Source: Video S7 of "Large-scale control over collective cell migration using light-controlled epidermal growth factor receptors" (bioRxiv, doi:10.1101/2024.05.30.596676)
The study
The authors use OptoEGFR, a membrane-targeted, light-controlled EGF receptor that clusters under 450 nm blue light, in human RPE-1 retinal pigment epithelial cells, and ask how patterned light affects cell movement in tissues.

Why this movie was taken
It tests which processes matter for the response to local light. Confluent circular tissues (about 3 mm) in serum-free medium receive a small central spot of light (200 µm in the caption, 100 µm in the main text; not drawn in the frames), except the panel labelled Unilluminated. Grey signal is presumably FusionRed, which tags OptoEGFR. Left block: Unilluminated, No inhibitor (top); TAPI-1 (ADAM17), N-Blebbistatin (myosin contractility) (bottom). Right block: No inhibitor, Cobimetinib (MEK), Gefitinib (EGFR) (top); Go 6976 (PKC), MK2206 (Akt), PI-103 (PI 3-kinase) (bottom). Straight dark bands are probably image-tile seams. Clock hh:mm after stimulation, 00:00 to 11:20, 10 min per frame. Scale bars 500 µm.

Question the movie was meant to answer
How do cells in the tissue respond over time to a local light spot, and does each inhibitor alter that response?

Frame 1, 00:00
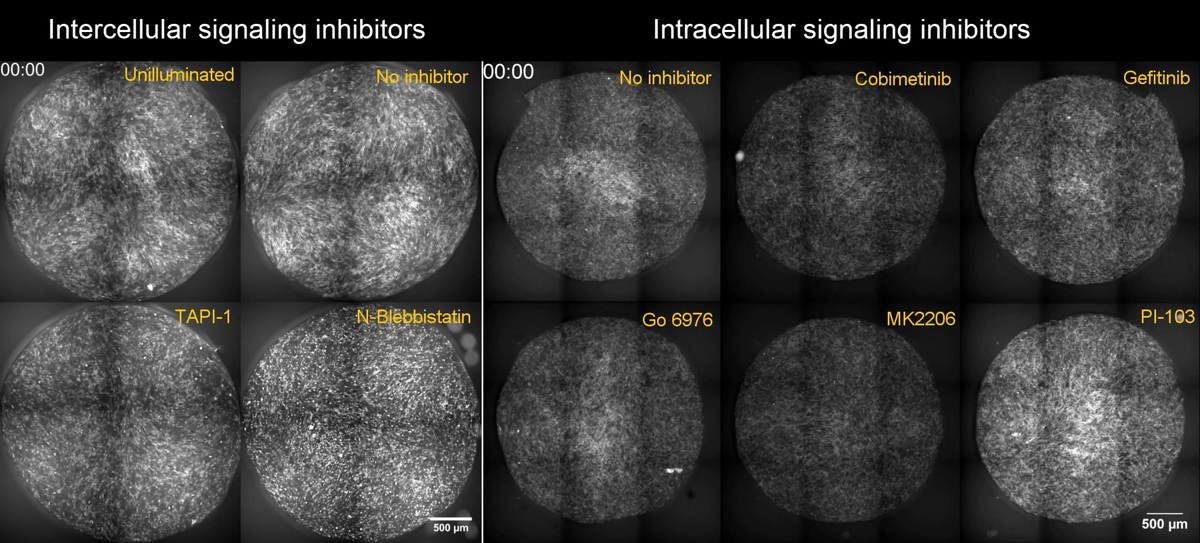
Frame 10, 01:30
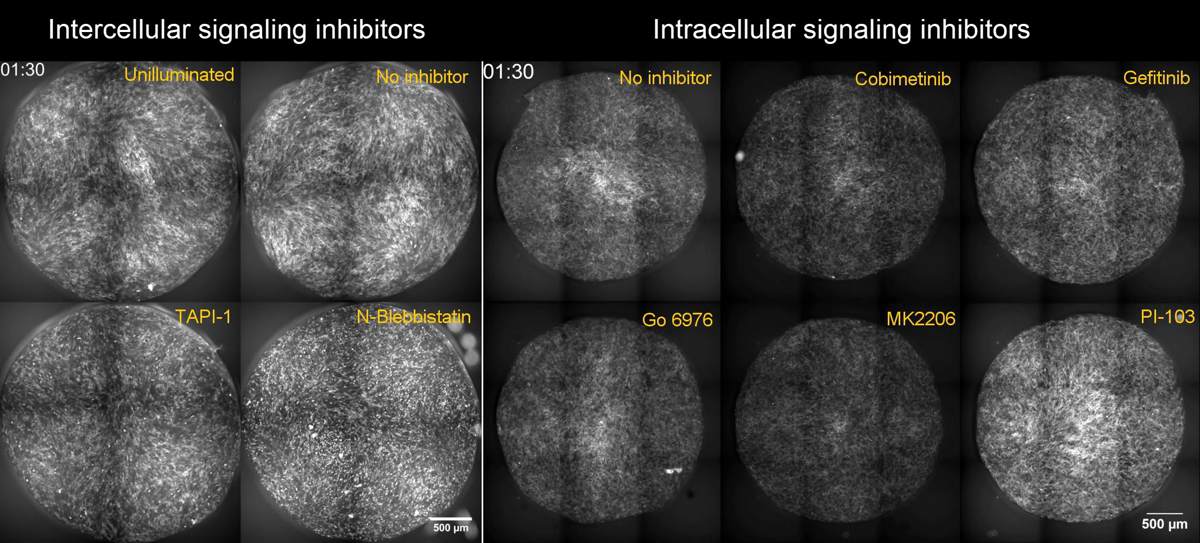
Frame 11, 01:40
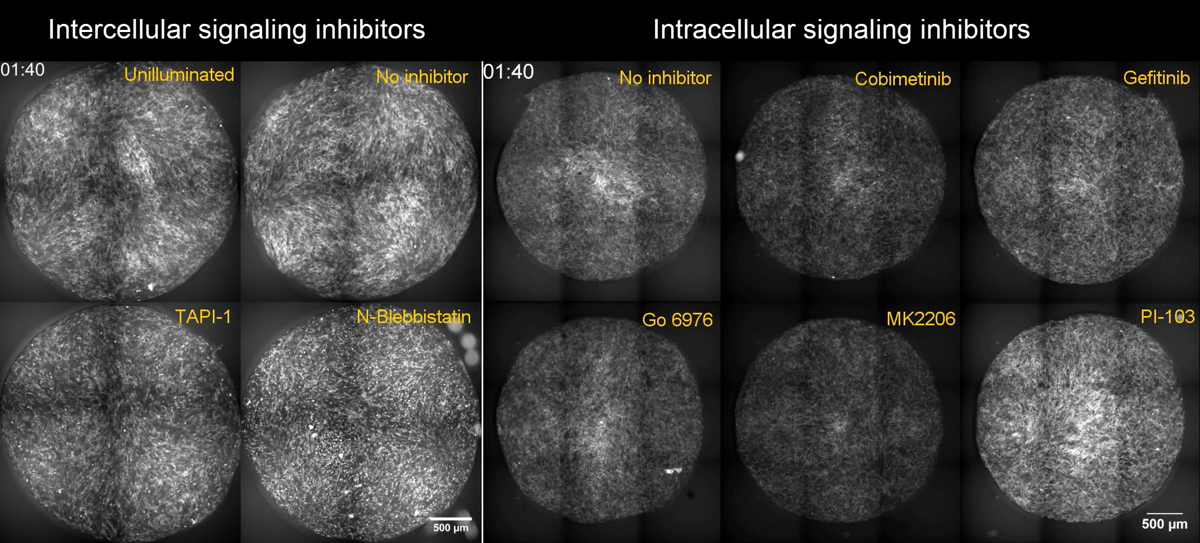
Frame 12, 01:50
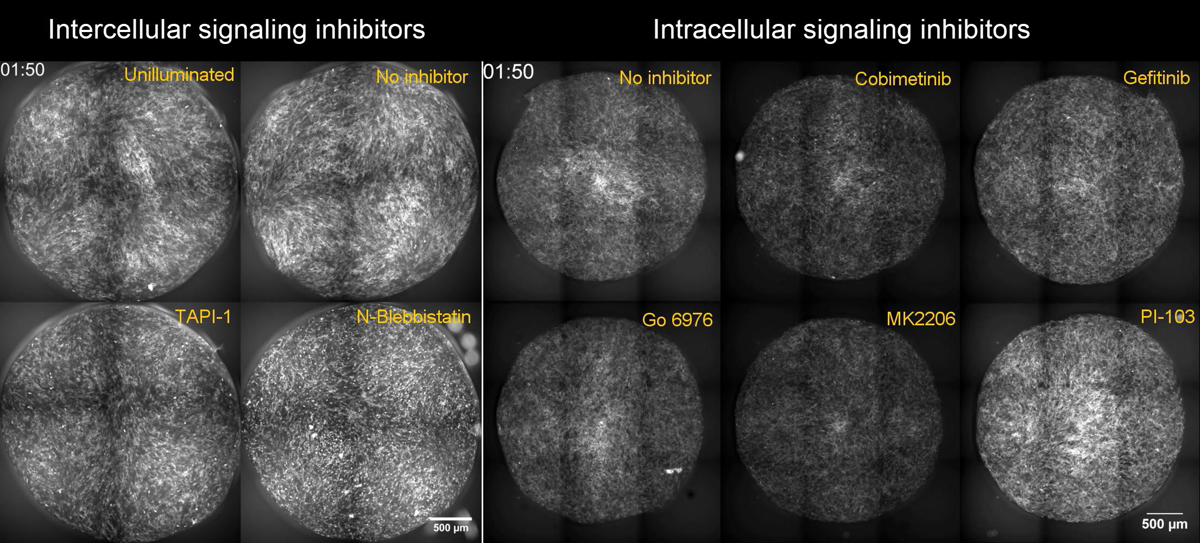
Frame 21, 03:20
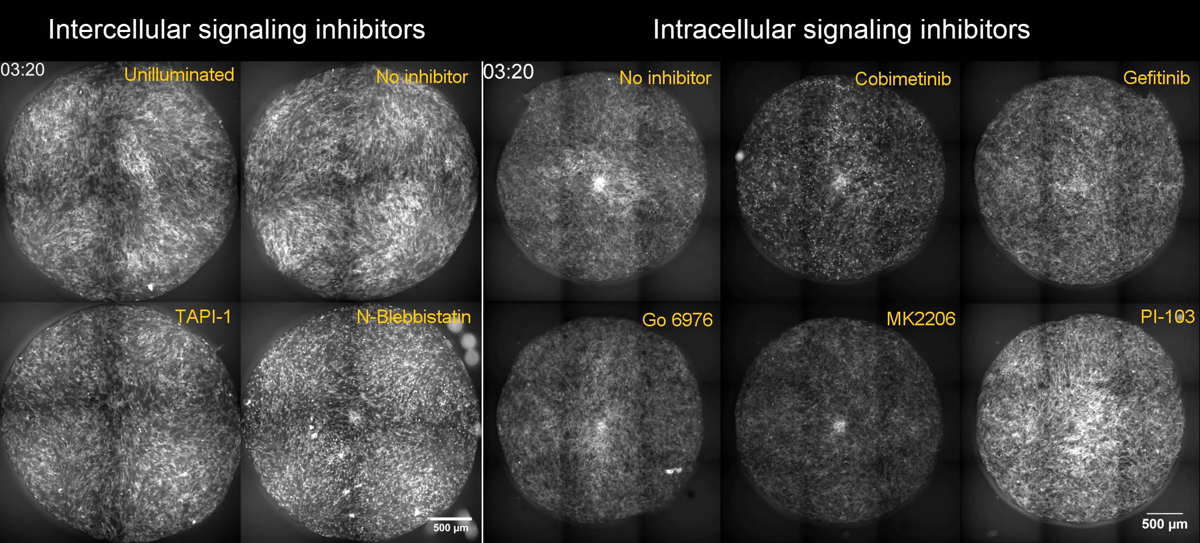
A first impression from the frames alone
A small lit patch gathers surrounding cells into a compact cluster that lasts for hours and needs EGFR kinase activity. Seen: no focus at 00:00. A central OptoEGFR focus then builds over hours and stays to 11:20 in all these lit discs, but not without light or with gefitinib. The focus stays local in tissues about 3 mm wide, and neighbours drift inward. Inference: local receptor activity makes the lit patch a sink for cells. Loss of the focus under gefitinib makes a purely optical or FusionRed photo-effect unlikely. The survival of the response under TAPI-1 argues against an ADAM17-shed ligand relay as the main recruiter.

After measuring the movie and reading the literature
A lit spot draws in neighbouring cells
Shining blue light on a small patch of cells carrying a light-controlled growth-factor receptor makes surrounding cells move in and pile up there over hours, but not when EGF-receptor kinase or PI 3-kinase inhibitors are added, which is the result the paper itself reports and plots.

Cells carrying a light-controlled EGF receptor gather at a small lit spot. The first reader's observation is correct, and it is the main result of the paper.

In Video S7 a central focus with inward flow forms in 7 of 7 lit discs that lack an EGFR or PI 3-kinase inhibitor, in 0 of 2 discs with gefitinib or PI-103, and in 0 of 1 unlit disc. There is one tissue per condition. Centre-to-ring brightness rises 1.8 to 3.8 fold in the seven and 0.87 to 1.06 fold in the three others; off-centre positions never exceed 1.45. One control focus is clipped white, so its value is a lower bound.

Because the label is on the receptor, brightness alone does not prove movement. At 150-300 µm from the centre, tissue flows inward at 1.6 to 4.6 µm/h in the seven discs and at 0.33 or less in the others. A static bright spot painted on the quiet discs gave no such flow; an imposed inward warp was detected, though read at a little over half. The unlit disc drifts outward by up to 0.8 µm/h, which sets the real error. Flow is mostly lost beyond 450 µm, though two discs keep 0.6 to 0.8 µm/h there.

Measured in other movies, flow is inward in both lit tissues of Video S4 and not in the unlit one, and inward in Video S1. In Video S8 it is weak in MCF10A OptoEGFR cells (0.74 µm/h) and absent with OptoSOS, although OptoSOS brightness also rises somewhat.

Several tests could not be run here: S7 has no nuclear label, no kinase-dead receptor was found, and the light spot is not drawn. Gefitinib also hits the native receptor, so the need for the engineered receptor's own kinase is inferred. The authors supply two of the reader's tests: nuclear density rises about 2.6 fold with a depleted ring for a 1 mm spot, and the cluster remains 43 h after light-off. OptoFGFR cells are excluded from the lit circle, against a plain light effect. Survival under TAPI-1 argues against an ADAM17 relay, and the gap experiment agrees. How neighbours follow remains the authors' model.

The paper states these points, cites this movie and plots them in Fig. 4C-F. In MDCK sheets, by contrast, ligand shedding is needed for ERK activation; the authors discuss this difference. Nothing new is left beyond two footnotes: the text credits blebbistatin with a wider zone that Fig. 4D shows for TAPI-1, and MK2206 has the widest zone in Fig. 4F without comment.

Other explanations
1. Receptor brightening or build-up without movement. Against: flow outside the spot in 7 of 7, the static-spot control, nuclear density in Fig. 2G, brightfield in Fig. S2H-I. For, as a contributor: in S8 the OptoSOS in/out brightness rises 1.12 to 1.41 without inward flow, so brightness alone is not proof of movement. About 3% as main cause.
2. Local proliferation. Against: serum-free medium, onset within 1.3-2.2 h, converging flow. About 1%.
3. Heating or phototoxic attraction. Against: absent with gefitinib and PI-103; OptoFGFR cells thin out in the lit circle (Fig. S1A); OptoSOS shows no inward flow. About 1%.
4. Gefitinib acts partly through the native EGFR. Untested: it blocks both receptors. About 10% as a contributor; compatible with the main reading.
5. Seams or a missed light spot. Seams exist from 00:00 and in the unlit disc. A missed spot in this gefitinib or PI-103 disc cannot be excluded from the movie, but Fig. 4F shows zero in all replicates pooled (N=3-5). About 1%.

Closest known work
Source preprint 10.1101/2024.05.30.596676, opened: same claim, movie and inhibitors; nothing is left as new.
PMC8548211, opened in passages: EGFR ligands and ADAM17 in ERK waves of migrating MDCK sheets. Same receptor family and collective movement; differs in that shedding is required for ERK activation there, whereas here movement survives TAPI-1 and MEK inhibition.
PMC8473723, opened in passages: light-activated FGFR2 promotes migration in HEK 293T and, short term, keratinocytes. Same idea of a light-driven receptor; no convergence on a lit spot in the passages read.
Abstract only: PMC7753989 (ADAM17-EGFR in electric-field migration), PMC10553818 (optogenetic PI3K guiding single HL-60 cells).

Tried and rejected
Repeated or spliced frames: none. Static brightening faking flow: no. Off-centre null for the focus: no position reaches the lit values. Ring depletion as mass balance: not usable, since ring/far brightness also falls in the unlit (0.91 to 0.82) and gefitinib (1.32 to 1.17) discs and display is clipped. S8 was first judged by eye; measured flow is weak.

